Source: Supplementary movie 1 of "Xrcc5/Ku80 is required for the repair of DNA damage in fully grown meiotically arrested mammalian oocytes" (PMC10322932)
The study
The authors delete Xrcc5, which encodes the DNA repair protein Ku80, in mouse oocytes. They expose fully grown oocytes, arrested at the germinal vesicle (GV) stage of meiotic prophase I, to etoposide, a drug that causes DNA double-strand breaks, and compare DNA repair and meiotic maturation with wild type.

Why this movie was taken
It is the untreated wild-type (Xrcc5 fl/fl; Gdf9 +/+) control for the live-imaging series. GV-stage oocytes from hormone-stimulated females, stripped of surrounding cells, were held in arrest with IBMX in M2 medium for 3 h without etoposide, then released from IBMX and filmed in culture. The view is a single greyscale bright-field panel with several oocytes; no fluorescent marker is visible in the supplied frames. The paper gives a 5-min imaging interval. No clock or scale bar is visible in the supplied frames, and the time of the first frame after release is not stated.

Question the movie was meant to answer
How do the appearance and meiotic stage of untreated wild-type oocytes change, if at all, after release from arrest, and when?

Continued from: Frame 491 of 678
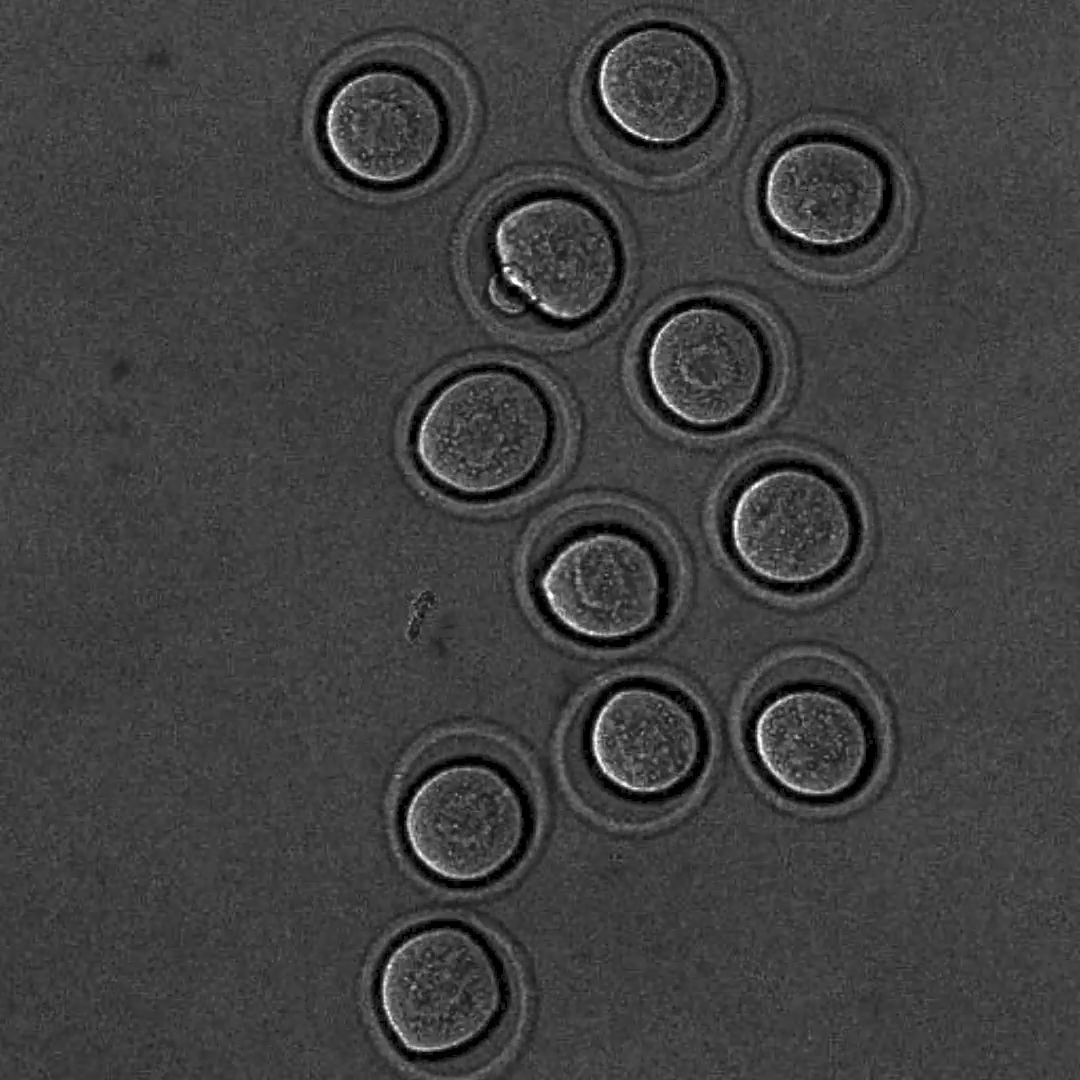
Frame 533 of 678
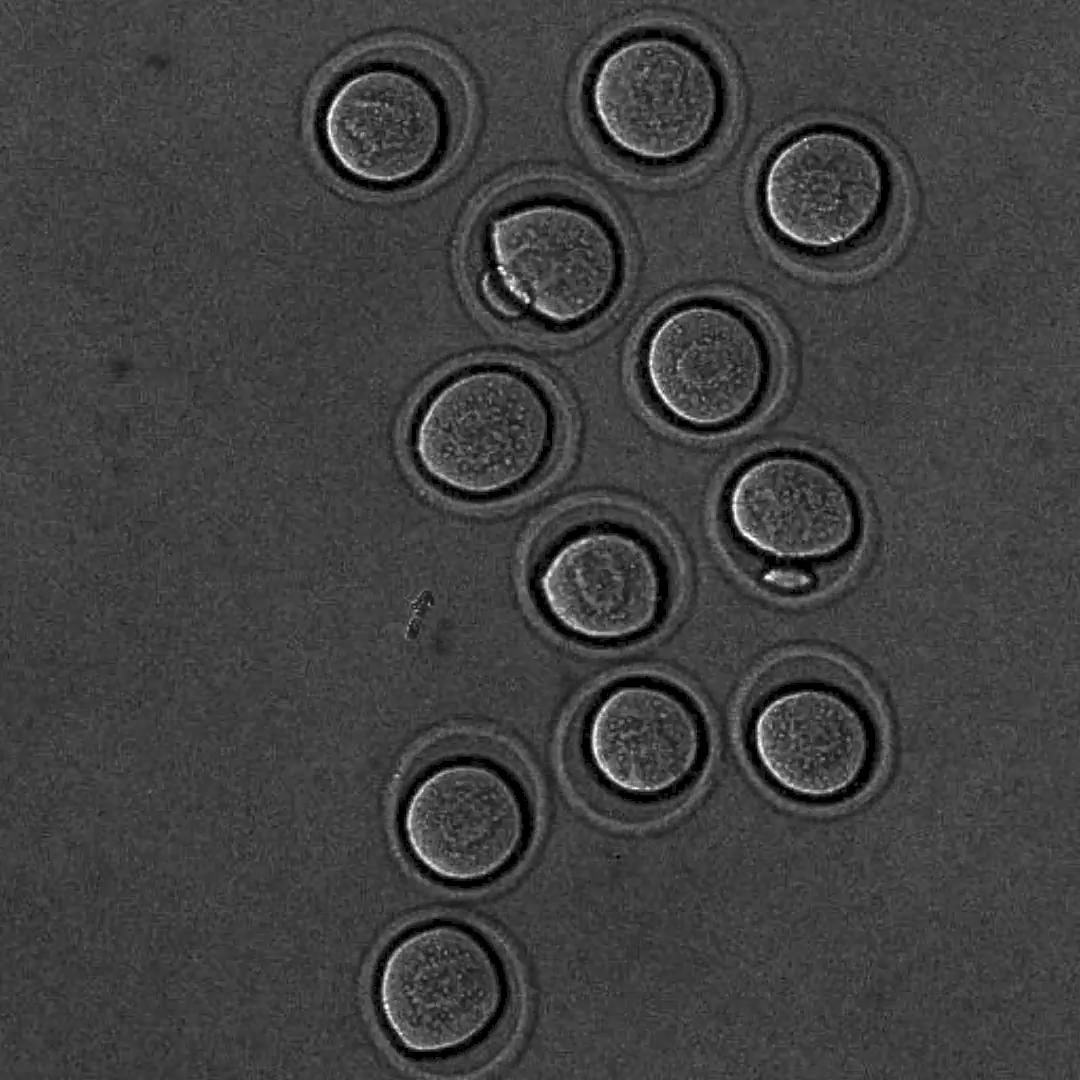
Two more oocytes now appear to divide, so anaphase I and asymmetric cytokinesis are probably being completed one cell at a time. The upper right oocyte is the earlier of the two. After brief bright spots at its lower cortex, it changes abruptly from oval to nearly round, and in the same few time points lines appear inside its outline that enclose a lobe, with a notch where one meets the edge. The lines then persist, so this is probably a polar body overlapping the cell in our line of view, although a surface fold is possible.

The right-hand cell just below the upper central oocyte is smooth until late in the interval. It then shows a small bright spot at its lower cortex and, within about 10 minutes, a distinct lens-shaped body in the perivitelline space, while the oocyte flattens beside it. That speed fits a contractile actomyosin ring closing around one pole of a cortical spindle, as known from other work.

The first cell's bud persists, which argues against a transient bleb. It flattens against the oocyte, whose neighbouring cortex becomes angular again, perhaps through renewed cortical tension. The central oocyte keeps its elongated zone and corner, so it has probably not divided yet.

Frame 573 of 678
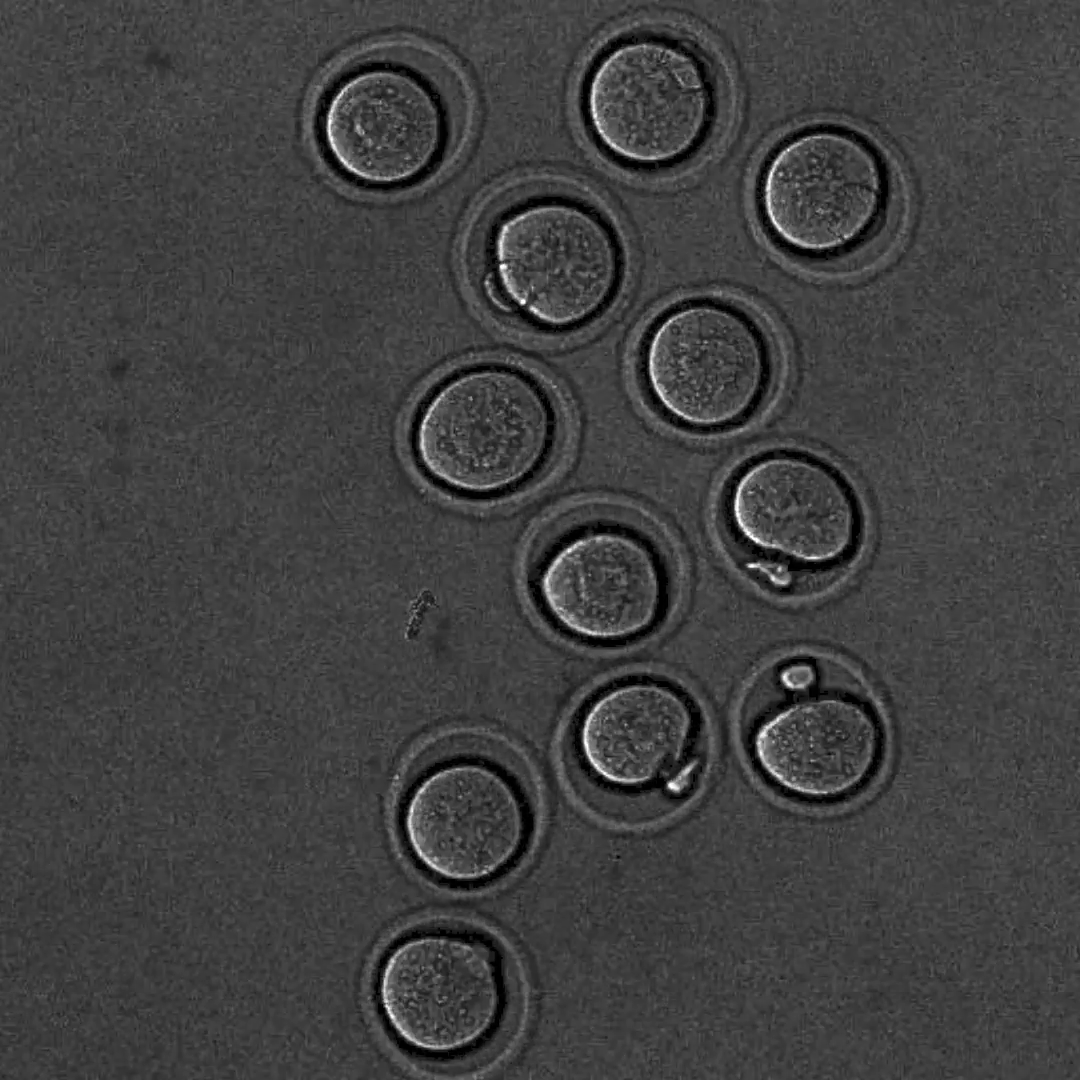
Anaphase I and polar body extrusion are now spreading through the group, with four oocytes carrying a clear polar body. The lower central cell keeps a small bright spot at its cortex, then indents and pushes out a bud there on a neck, and the bud looks separate within about 10 minutes, as expected of a contractile actomyosin ring closing. The lower right cell is smooth until late, forms a blunt peak, and about 10 minutes later has a small body beyond it in the perivitelline space, its cortex flattened alongside. Each cell commits abruptly but at its own time, consistent with APC/C-Cdc20 being switched on cell by cell.

The uppermost oocyte first dents at its cortex, then shows a small compartment within its outline, probably a polar body seen partly overlapping the cell. The upper right cell keeps the lobe enclosed by its internal lines, and its persistence makes a surface fold less likely; with these two, six cells have probably divided. The lowermost cell has just dented and may be starting.

The two earlier clear polar bodies remain, though the right-hand one becomes irregular. The central oocyte keeps its corner and still has not divided.

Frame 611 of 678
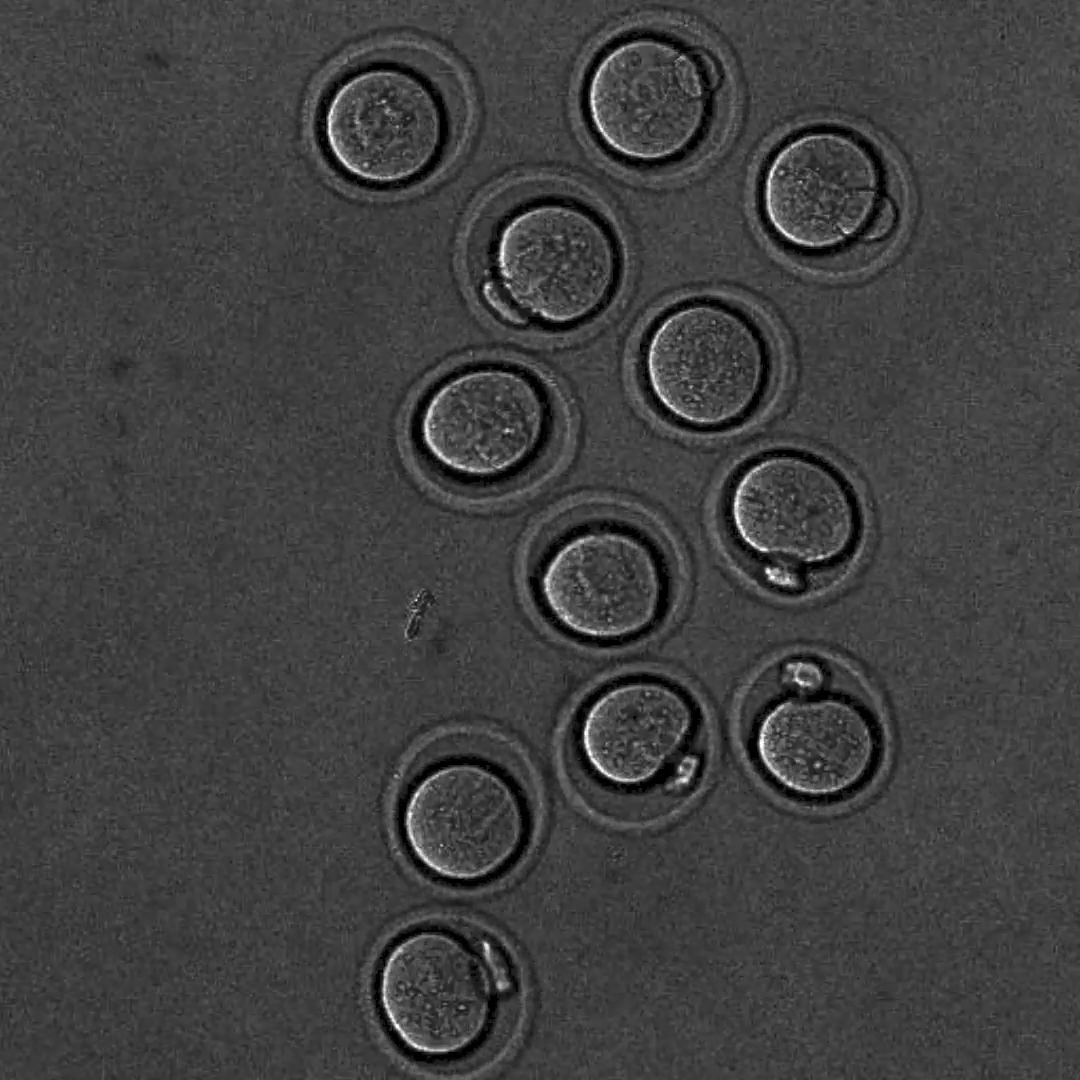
Seven of the twelve oocytes have now extruded a polar body, so anaphase I and asymmetric cytokinesis are reaching the majority, still one cell at a time. The lowermost oocyte, only dented before, forms a bright body at that site by the first new time point; this then flattens in the perivitelline space. In the upper right and uppermost oocytes, the enclosed compartments become rounded and bulge past the cell outline, so both are polar bodies overlapping the oocyte rather than surface folds.

Earlier polar bodies persist and some become more compact or granular, as expected if cytokinesis has sealed them off.

The left-hand oocyte is probably next. It dents at its lower edge while its projected area drops by about a sixth within roughly 10 minutes and the space beneath the zona widens. The lowermost cell contracted similarly as it budded, which favours the start of division, although late detachment could look the same. A faint curved line appears near its lower edge at the end, but no polar body stands clear of the cell. The central oocyte keeps its corner, and the lower left cell shows faint internal streaks, conceivably a spindle. Neither has visibly divided, nor have the other undivided cells.

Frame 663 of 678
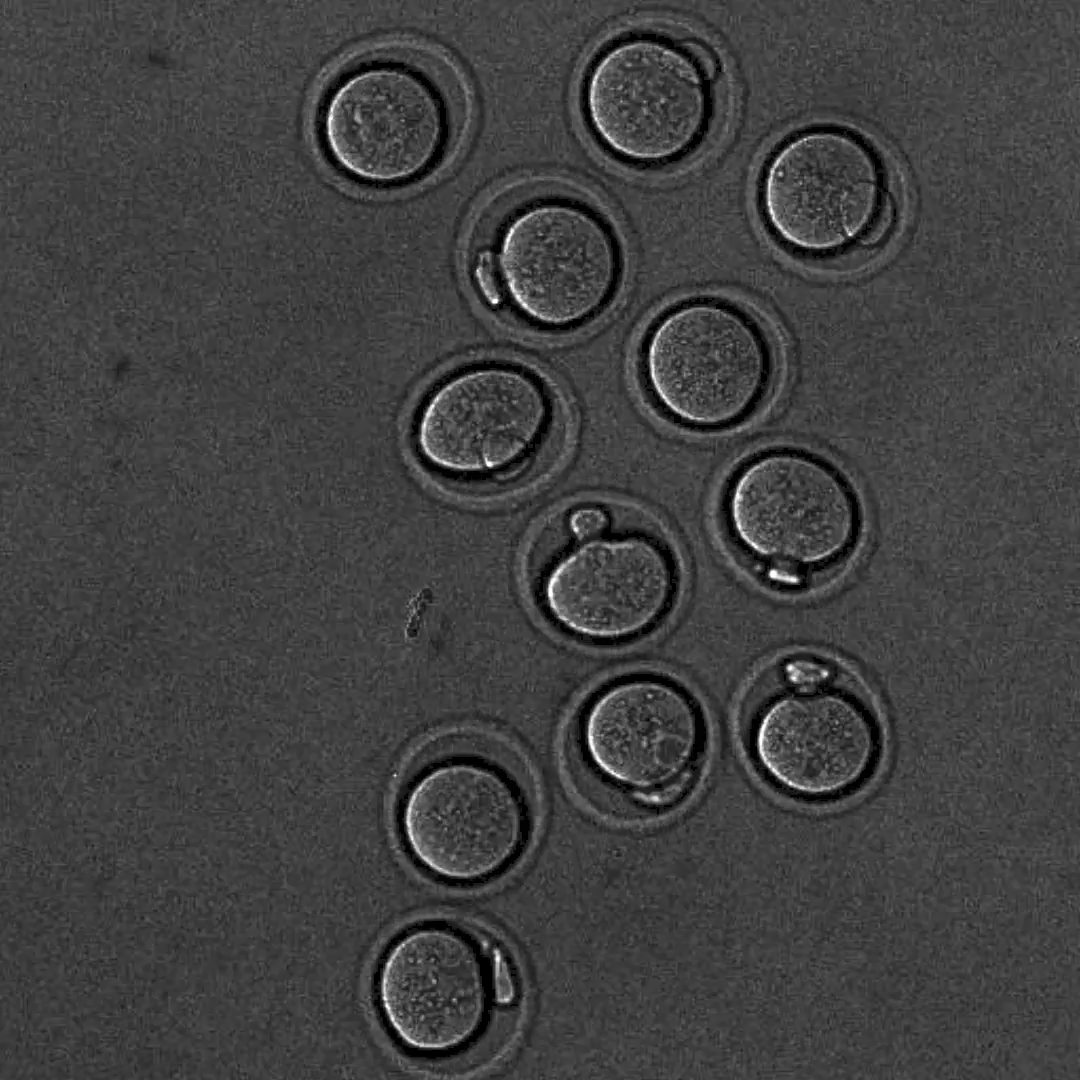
Nine of the twelve oocytes have now probably completed anaphase I, as two more extrude polar bodies. The central oocyte loses its corner and its inner zone becomes indistinct shortly before dividing. It then forms a blunt cortical peak, which becomes a round bud on a narrow neck. This sequence fits a spindle reaching the cortex and an actomyosin ring constricting, though neither is labelled. In the left-hand oocyte the curved internal boundary sharpens and finally bulges past its outline, probably a polar body overlapping the cell.

The lower central oocyte changes after its division. Its polar body stretches into a long crescent, and a round, darker compartment appears inside the oocyte's outline just beside it. This could be part of the polar body lying over the cell, a cortical bleb or a vacuole; nothing here identifies it.

The lower right oocyte rounds up beside its polar body, and the formerly most angular cell regains a smooth contour, probably as the cortex relaxes after cytokinesis. From other work, such cells proceed to metaphase II arrest, which isn't visible here.

The upper left, upper central and lower left oocytes show no polar body. The lower left cell's streaks fade without division, so they are weak evidence for a spindle.

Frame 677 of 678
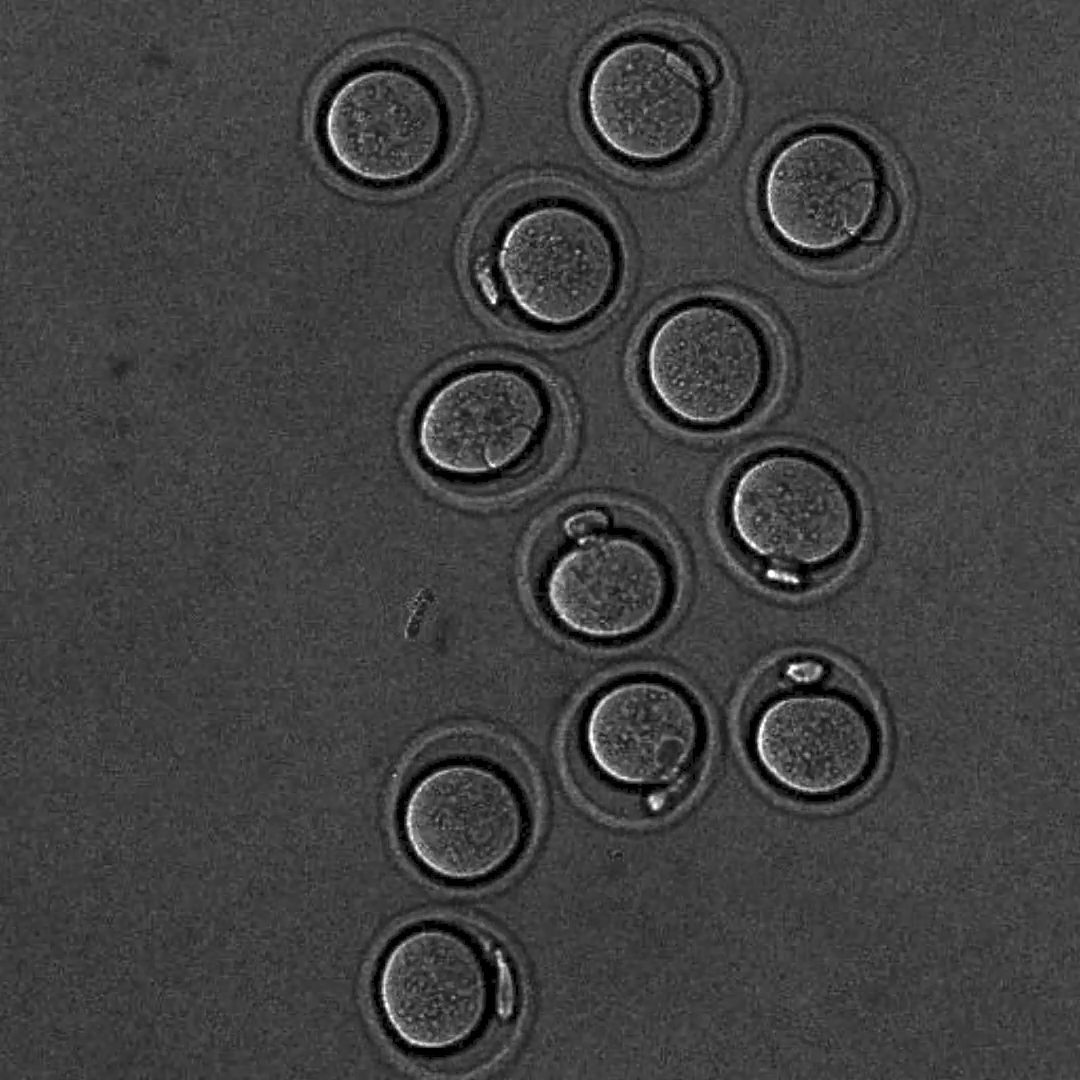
The system ends with nine of twelve oocytes having probably completed asymmetric division, and none joins them in this last interval. The newest divider, the central oocyte, finishes reshaping: its shouldered outline rounds up within a few time points while its polar body flattens and broadens against it, as expected if the actomyosin ring has closed and cortical tension is relaxing.

Older polar bodies are changing too. The lower right cell's becomes smaller and more compact, while the lower central cell's shrinks from a broad crescent to a bright remnant with small fragments beside it. That may be early degeneration, common for mouse polar bodies in other work, although rotation could mimic some of the loss. The round compartment beside it, inside the oocyte's outline, becomes sharper, so it is not a passing focal effect, but its identity stays open.

The upper left, upper central and lower left oocytes remain undivided; the upper left cell's inner zone fades, but its cortex doesn't deform. They could be late or arrested in meiosis I, and a polar body hidden directly above or below a cell cannot be excluded. Counted by changes of image, filming lasted about 13.2 hours, so this undamaged baseline shows probable GVBD in all twelve cells and polar bodies in about 75%.

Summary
Wild-type oocytes released from IBMX resume meiosis through a sequence that is probably driven by falling cAMP and rising CDK1-cyclin B, known from other work but unlabelled here. All twelve begin with a nucleolus, the marker of an intact GV. The file contains 159 distinct images, so times assume 5 minutes per change of image and count from filming start, since the delay after release is unknown. Nucleoli disappear between about 40 and 65 minutes (frames 33–55), so GVBD is probably complete in all cells within that half hour.

Over the next hours several oocytes pull unevenly from their zonae, forming scallops and tethers, while most of them shrink; by about 8.4 h (frame 431) most have rounded up. Inner zones of organised cytoplasm, visible from about 4–5 h (frame 259), may surround meiosis I spindles. Polar bodies appear between about 9.3 and 12.8 h (frame 491 shows the first), reporting probable anaphase I and asymmetric division one cell at a time. Nine oocytes carry one by the end at about 13.2 h; three remain undivided.

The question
Untreated oocytes do change after release. All twelve probably undergo GVBD, and nine (75%) extrude a first polar body before filming ends. Frame 1 shows nucleoli in every cell, frame 33 shows three already lost, and frame 87 shows none. Frame 533 shows two clear polar bodies and one probable one, and frame 677 shows nine. In the nine dividers, the polar body follows loss of the nucleolus by about 8.7–12.1 h (median 10 h).

The movie answers clearly what changes and in what order, but only partly when. It has no clock and lacks the release time, so the hours rest on the stated 5-minute spacing. The nucleolus stands in for the nuclear envelope, and metaphase II cannot be confirmed without labelled chromosomes. Whether the three undivided cells are late or arrested, or hide a polar body along the line of view, remains open.

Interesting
First, cells leave the zona unevenly after GVBD, with scallops, thin membrane sheets and tethers that later smooth (frames 259 and 533). Most of the rounder cells lose about 5–16% of their projected area by 8.4 h. In the companion movie of wild-type oocytes given 100 µg/ml etoposide, two cells that kept their nucleoli stayed close to their zonae while others that lost theirs pulled away, which suggests that detachment follows GVBD even after damage. GLYT1 alone is a poor explanation for the timing, because in isolated oocytes it becomes active within 1–2 h even under arrest (PMC5429605). The shape change is certain; its cause is not. Labelling membrane and zona, measuring volume, and inhibiting GLYT1 or actin would test it.

Second, the three oocytes that lost nucleoli first (frame 33) were also the first three to form polar bodies, at about 9.3, 9.8 and 10.3 h. GVBD timing may set division timing, or both may reflect oocyte quality. The link is weak beyond those three: the lower left cell lost its nucleolus early and never divided, while the lower central cell was among the last to lose its own and divided fourth. My confidence is low with twelve cells; per-cell timing in many oocytes, with a CDK1 sensor, would test it.

Third, polar bodies do not simply emerge where the perivitelline space is widest. The lower right and central cells budded into a wider gap (frames 573 and 663), but the formerly most angular cell budded on the side where it lay close to the zona (frame 491), and the uppermost cell's also formed away from its wider gap. Zona confinement is therefore unlikely to dictate the site alone; spindle position probably does. My confidence is low to moderate; tracking spindles in three dimensions, with and without zonae, would test it.

